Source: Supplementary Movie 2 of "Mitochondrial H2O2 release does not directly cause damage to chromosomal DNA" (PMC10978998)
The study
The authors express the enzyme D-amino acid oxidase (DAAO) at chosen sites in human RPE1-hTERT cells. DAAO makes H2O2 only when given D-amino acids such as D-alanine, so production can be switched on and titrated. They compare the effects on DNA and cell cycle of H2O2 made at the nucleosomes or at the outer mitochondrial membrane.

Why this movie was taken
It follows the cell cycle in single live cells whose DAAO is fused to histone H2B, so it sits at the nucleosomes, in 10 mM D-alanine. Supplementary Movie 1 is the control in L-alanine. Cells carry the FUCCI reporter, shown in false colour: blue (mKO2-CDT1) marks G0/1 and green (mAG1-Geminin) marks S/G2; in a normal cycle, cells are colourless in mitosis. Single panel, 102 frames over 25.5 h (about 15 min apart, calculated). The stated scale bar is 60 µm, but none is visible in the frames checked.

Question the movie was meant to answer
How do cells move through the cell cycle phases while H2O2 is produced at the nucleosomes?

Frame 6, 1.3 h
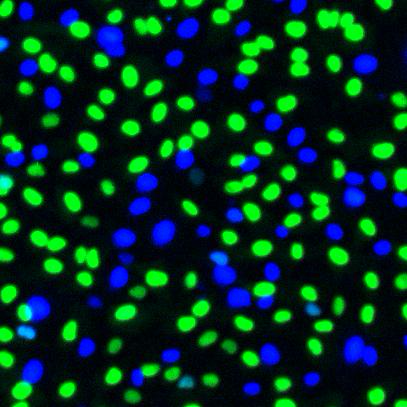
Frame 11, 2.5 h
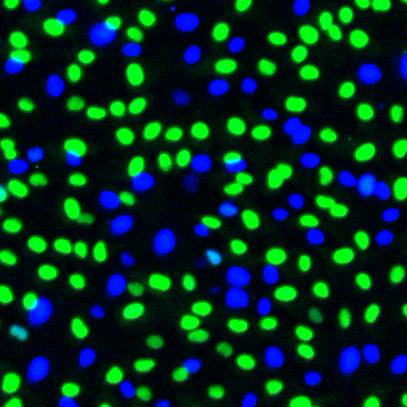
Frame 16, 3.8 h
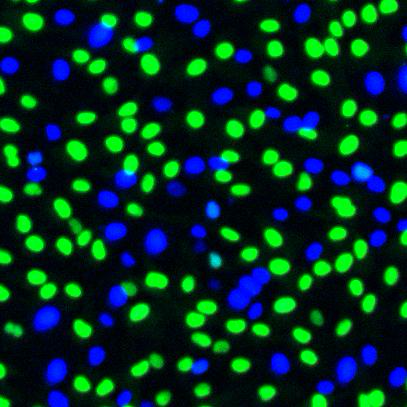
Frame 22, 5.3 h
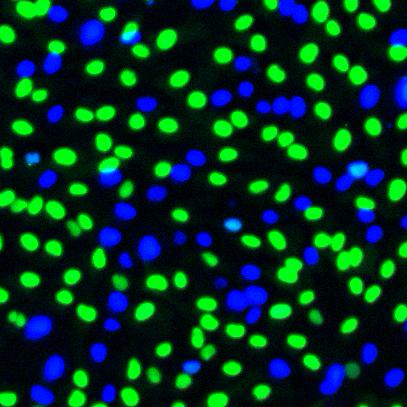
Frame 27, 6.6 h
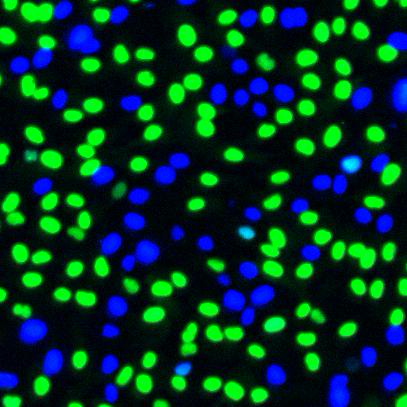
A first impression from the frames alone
Some cells stall for hours at G1/S with both reporters high, then lose CDT1 abruptly. Seen: the right-hand nucleus adds Geminin gradually from about 1.3 h but keeps strong CDT1 until 11.1-11.9 h, then sheds most of it within about an hour. The central and lower-right cells repeat this over roughly 5-6 h. Known: Geminin can accumulate once APC/C-Cdh1 is off, while this CDT1 fragment is destroyed by SCF-Skp2 as S phase starts, and the overlap is usually a short window. Inference: peroxide at nucleosomes may not simply close G1/S. It may stretch the interval between APC/C inactivation and full CDK2/SCF-Skp2 activity, leaving cells in a stalled but still switch-like intermediate. The notes record the entries but not this long dwell.

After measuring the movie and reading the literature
Long two-colour phase also occurs without peroxide
A few cells do carry both cell-cycle markers for about 6 to 11 hours before quickly losing one, but in the no-peroxide control about a third to a half of the measured cells do so for at least as long as the two ordinary-looking cases, so only one unusually slow cell stands out and no stall caused by peroxide is shown.

The cause could not be tested: no DNA-synthesis or CDK2 marker was imaged, raw data are not available, and only four D-alanine cells, chosen because they stood out, could be followed. What can be tested is whether their long two-colour phase is absent without peroxide. It is not.

A FUCCI cell entering S phase is for a time positive for both reporters, because Geminin begins to accumulate before the CDT1 fragment is destroyed. The first reader saw cells in D-alanine that stay in this state for hours and proposed a stall caused by peroxide.

The observation holds. Each case is a single nucleus. The right-hand cell is double-positive for 10.0 h by whole-nucleus signal or 11.4 h in the nuclear core, the upper central cell for 6.3 h and the lower-right cell for 5.75 h. The central event is really two cells, the other lasting at least 3.3 h. CDT1 then falls within about an hour. Blue is clipped for most of each dwell, which flattens the plateau.

The L-alanine control, where DAAO makes no peroxide, behaves alike. At equal thresholds, 29 of 59 control passages last as long as the lower-right cell, 19 of 59 as long as the upper central cell, and 1 of 59 as long as the right-hand cell; the control median is 5.75 h and the maximum 12.25 h. CDT1 loss also takes about 1 h there, and a gallery confirms the sequence.

Some measurements go against this reading. The control movie appears brighter, by an unknown factor. With a stricter control threshold of 100, the right-hand cell exceeds all 64 control passages (11.4 against 11.25 h), and only 11 and 15 of 64 match the other two. Its large nucleus may help explain it, since larger control nuclei dwell longer, but just 1 of 7 large control nuclei matches it. A modest lengthening by peroxide therefore remains possible, at about 10%.

Double-positive nuclei are rarer in D-alanine, 3.5-5.6% against 12-18%, but the gap exists in the first frame. It is consistent with the arrest the paper reports, without proving it.

The paper reports no dwell time in the text searched, but its Fig. 4f scheme draws a yellow segment in the normal cycle. Its Supplementary Fig. 13 was not available. The nearest known result is that almost all double-positive cells of a human FUCCI line incorporate EdU and so are in early S phase (PMC4178124); applying it here is inference. The finding is best read as ordinary reporter behaviour plus one slow outlier.

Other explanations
1. Nuclear peroxide stretches the interval between APC/C-Cdh1 inactivation and CDT1 destruction. For: the right-hand cell is matched by only 1/59 control passages, or 0/64 with a gain-adjusted threshold; the other two then move into the upper quarter. Against: at equal thresholds those two are ordinary; the control has dwells up to 11-12 h with the same fast loss; the cells were picked because they stood out. A modest lengthening is not excluded. About 10%.
2. Overlapping nuclei. For: real overlaps occur elsewhere (frames 34-36). Against: the four cells are single nuclei, green/blue correlation up to 0.98 in the right-hand cell. About 1%.
3. Display saturation flattens the plateau and sharpens the fall. It affects both movies and cannot create the overlap. A contributor.
4. Large, possibly polyploid nuclei cross slowly whatever the treatment. For: size-duration correlation in the control; 5 of 7 large control nuclei (>=380 px) last >=6.25 h. Against: only 1 of those 7 reaches the right-hand cell's core dwell, and 0 of 7 when gain-adjusted; bigger nuclei also look brighter; ploidy unknown. A possible contributor to the outlier.
5. Mitotic bypass (green to blue) mistaken for G1/S. Against: all four cells go blue to green.

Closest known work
Nearest: PMC4178124 (passages read): in human FUCCI beta cells almost all double-positive cells are EdU-positive, i.e. early S. Same reporter logic; no peroxide and no dwell comparison. What is left as new is only an unproven modest lengthening under nuclear peroxide.
PMC8984298 (passages read): melanoma FUCCI; yellow is early S, yellow-to-green rate 0.50 per h (mean about 2 h), shorter than in this RPE1 control; this counts against taking 5 h as universal.
PMC7705701 (passages read): HeLa-Fucci(SA), mKO2/mAG; both colours mark early S; irradiation, not peroxide.
PMC12316910 (passages read): RPE1 FUCCI after DNA damage, G1/S fates and mitotic bypass; no double-positive dwell in the passages read.
PMC8630071 (passages read): DNA damage lowers SKP2 through p53 and NUCKS1; a plausible route to delayed CDT1 loss, not tested here.
PMC6251881 (passages read): Geminin-positive, high-hCdt1 cells treated as early S.
PMC10978998: source paper (above).

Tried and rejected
- Automatic tracking of D-alanine crossings: 3-5 complete passages, some truncated or spurious, medians 1.0-4.0 h; not used as evidence that D-alanine is shorter.
- First lower-right and central-upper tracks began late or jumped to a neighbour; replaced by hand-placed positions.
- My earlier statement that the right-hand cell stays inside the control range at a stricter control threshold was wrong on the matched core measure: 11.4 h exceeds 11.25 h.
- Nuclear size explains only part of the outlier.
- Control set may include tracking errors and loses incomplete tracks; short fragments of 1-2 h are included.
- Are crossings rarer in D-alanine? Double-positive fraction 3.5-5.6% versus 12-18% by quarter, but 5/182 versus 26/149 nuclei already at frame 1. The gap is there at the start, and one field per condition cannot assign a cause.
- Searches for published long double-positive arrest after peroxide or DNA damage found none in the results returned.

